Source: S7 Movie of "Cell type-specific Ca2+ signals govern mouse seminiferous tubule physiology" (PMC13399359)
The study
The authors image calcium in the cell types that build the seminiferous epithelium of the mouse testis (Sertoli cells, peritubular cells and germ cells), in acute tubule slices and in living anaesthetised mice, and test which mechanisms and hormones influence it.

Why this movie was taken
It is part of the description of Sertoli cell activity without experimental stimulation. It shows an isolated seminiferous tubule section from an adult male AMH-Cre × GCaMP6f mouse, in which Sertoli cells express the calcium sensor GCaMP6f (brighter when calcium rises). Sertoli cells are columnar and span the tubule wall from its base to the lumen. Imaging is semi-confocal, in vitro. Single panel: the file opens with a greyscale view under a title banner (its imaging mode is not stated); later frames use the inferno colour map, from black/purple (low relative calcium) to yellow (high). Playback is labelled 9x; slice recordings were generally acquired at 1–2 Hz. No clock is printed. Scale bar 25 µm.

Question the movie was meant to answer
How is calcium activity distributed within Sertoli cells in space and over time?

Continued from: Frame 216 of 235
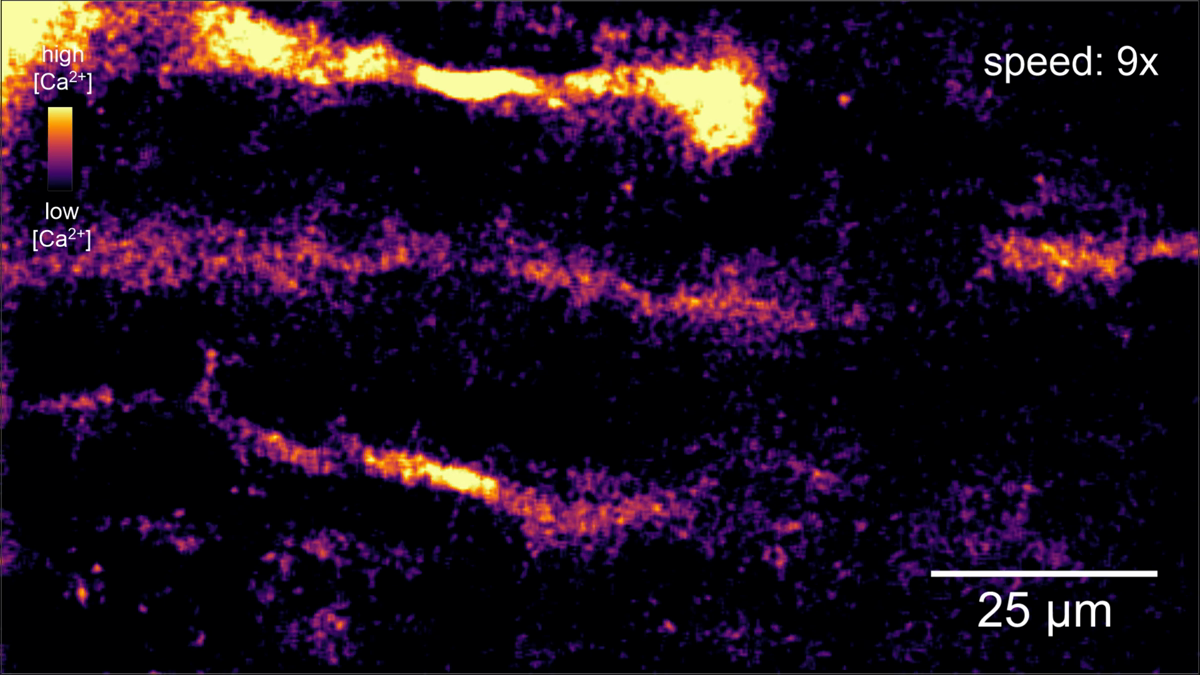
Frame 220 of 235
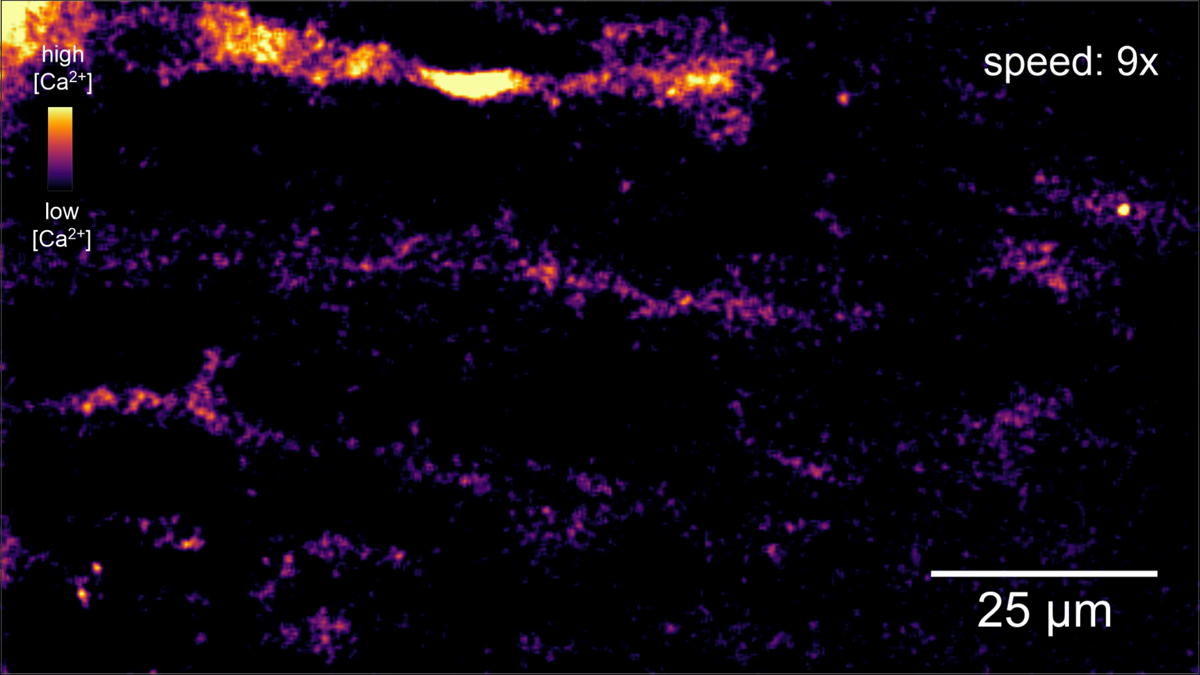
Calcium is being cleared across much of this field, but each Sertoli compartment recovers on its own schedule. In the upper-edge cell, the broad swelling falls from frame 218 and is largely dim by 220, while a slender stretch of about 11 µm stays high and the field corner recedes more slowly. The probable trigger site thus recovers early, as in the spurred cell. Thicker cytoplasm alone cannot explain which region lasts longest; that stretch may have sustained release, slower pumping or more sensor.

The lower process's rise stalls before the side spur and fades, mostly in frames 219–220. As it does, weaker signal strengthens at the spur and about 15 µm beyond it, repeating the earlier route with less strength, perhaps because stores had only partly refilled. This opposite change argues against simple focus loss.

The middle processes' diffuse rise and the wide patch fade without igniting a wave. A point about 1–2 µm wide flares beside the patch in frame 220; one frame cannot distinguish very local release from a transient artefact.

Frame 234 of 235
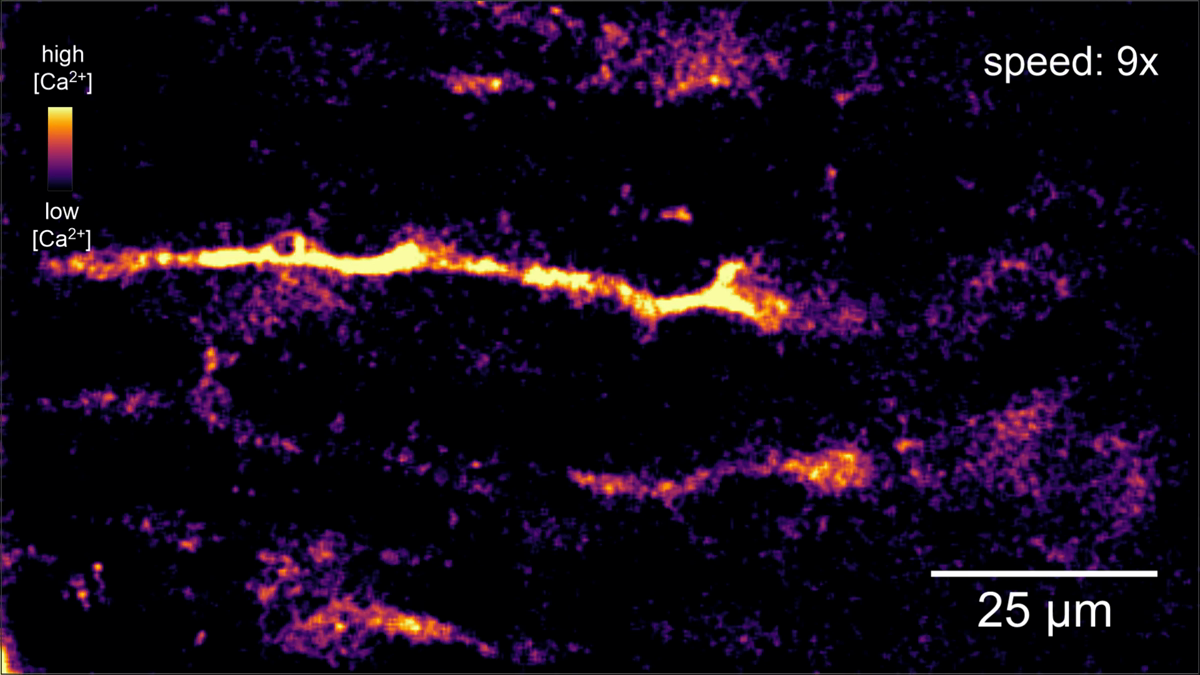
The second long Sertoli process fires for a third time from its spur region, again without stimulation. After more than 30 quiet frames, about 28 µm including its upper spur is high by frame 232, and the front then runs away from the spurs, gaining roughly 45 µm by 234. The trigger end stays high, while a weak branch on the opposite side recedes. All three starts of this process, at frames 131, 189 and 232, became long waves in the same direction, which supports a preferred trigger region with refilled stores.

The swollen upper process's plateau ends by frame 225, and the field is then nearly quiet. A domain about 25 µm wide at the upper edge flares by 229 and is mostly dim by 232 without recruiting the slender stretch. It lies beside the swelling, where brief flashes occurred near frames 127 and 161, so it is probably a separate compartment that fires only locally.

A diffuse bridge reaches from near the spur region to the lower group in frames 229–231, before the wave. Then a diffuse domain, a compact spot and the slim lower process rise in turn from 232 to 234, repeating the inward order of frames 129–131 and 178–181. A middle process ignited at almost the same time on all three occasions, so coupling is possible, but coincidence remains. A lowest-process segment also rises moderately. The point flare seen in frame 220 vanished by 222 without seeding a wave.

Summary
Sertoli cells are tall, branching supports for germ cells, and their calcium is thought to help control secretion and junction remodelling. The brightfield opening (frames 1–59) says nothing about calcium. GCaMP6f then shows slender Sertoli processes (frame 64), held as a still image through frame 110. From there, calcium rises repeatedly without stimulation.

Many processes run side by side, about 3 µm apart, and fire along fixed lines of their own. The spurred process carries waves in 111–121 and 179–190, and makes a start at 206 that fades. A second long process beside it fires at 131, 189 and 232, each time as a long wave away from its spurs. At the upper edge a slender process (64–113, 148–154, 193–199) takes turns with a swollen one (138–146, 211–221). The lower processes join the broadest activity around 159, and a slim one among them is entered three times from its far end (129–132, 178–181, 232–234). Between rises, calcium falls while the cells stay in place, probably by pumping into stores and outward. No clock is printed, so these times are frame numbers only.

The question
This movie answers the question partly, but its main point is clear: Sertoli calcium is unevenly distributed, recurrent and often travelling. Activity can stay within a short branch (148–156), hold along a segment (181–201), or sweep more than 80 µm of process (131–134, 189–191). In the same study's labelled in vivo movies the tubule wall is very roughly 70–120 µm thick, so such a wave could cover most of a cell's height. Recovery is also stepwise (190–196), and neighbouring processes keep largely separate timing, with occasional joint activity (159).

What remains unclear is where these events lie on the base-to-lumen axis, which processes are limbs of one cell, and whether bridges are real coupling. Relative signal gives no calcium concentrations, and one optical plane can miss connections. Fronts advance about 15–30 µm per frame. If each frame is one image taken at 1–2 Hz, that would be roughly 15–60 µm per second, but the frame interval is not given.

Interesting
1. Each long process has a start region and direction that repeat, but the outcome varies. The second process turned all three starts into long waves, while the spurred one failed at 206, 27 frames after its last start. Start regions may be rich in store-release channels, with refilling limiting propagation. I am confident of the separate lines and the repeats, but not of the mechanism. Test: image store calcium alongside cytosolic calcium, then block IP3 receptors or SERCA.

2. The slim lower process was entered from its far end three times, and each time a middle process ignited within a frame or two. A diffuse bridge between the groups also came and went (122, 159, 190, 211, 230). Neighbours may be coupled, since gap junctions occur between adjacent Sertoli cells (PMC9334284), or may share an unseen trigger. Three coincidences are too few to be sure. Test: fill single cells with dye, image in 3D, and block gap junctions.

3. The short cross-branch, probably squeezed between germ cells, switched to plateaus at frames 121, 148, 172 and 198, each lasting 8–10 frames, then stayed dim. Intervals of 24–27 frames suggest a local rhythm in a compartment isolated by narrow necks, perhaps serving local germ-cell contact. I am confident of the timing, but the function is a guess. Test: uncage calcium locally while labelling germ cells and junctions.

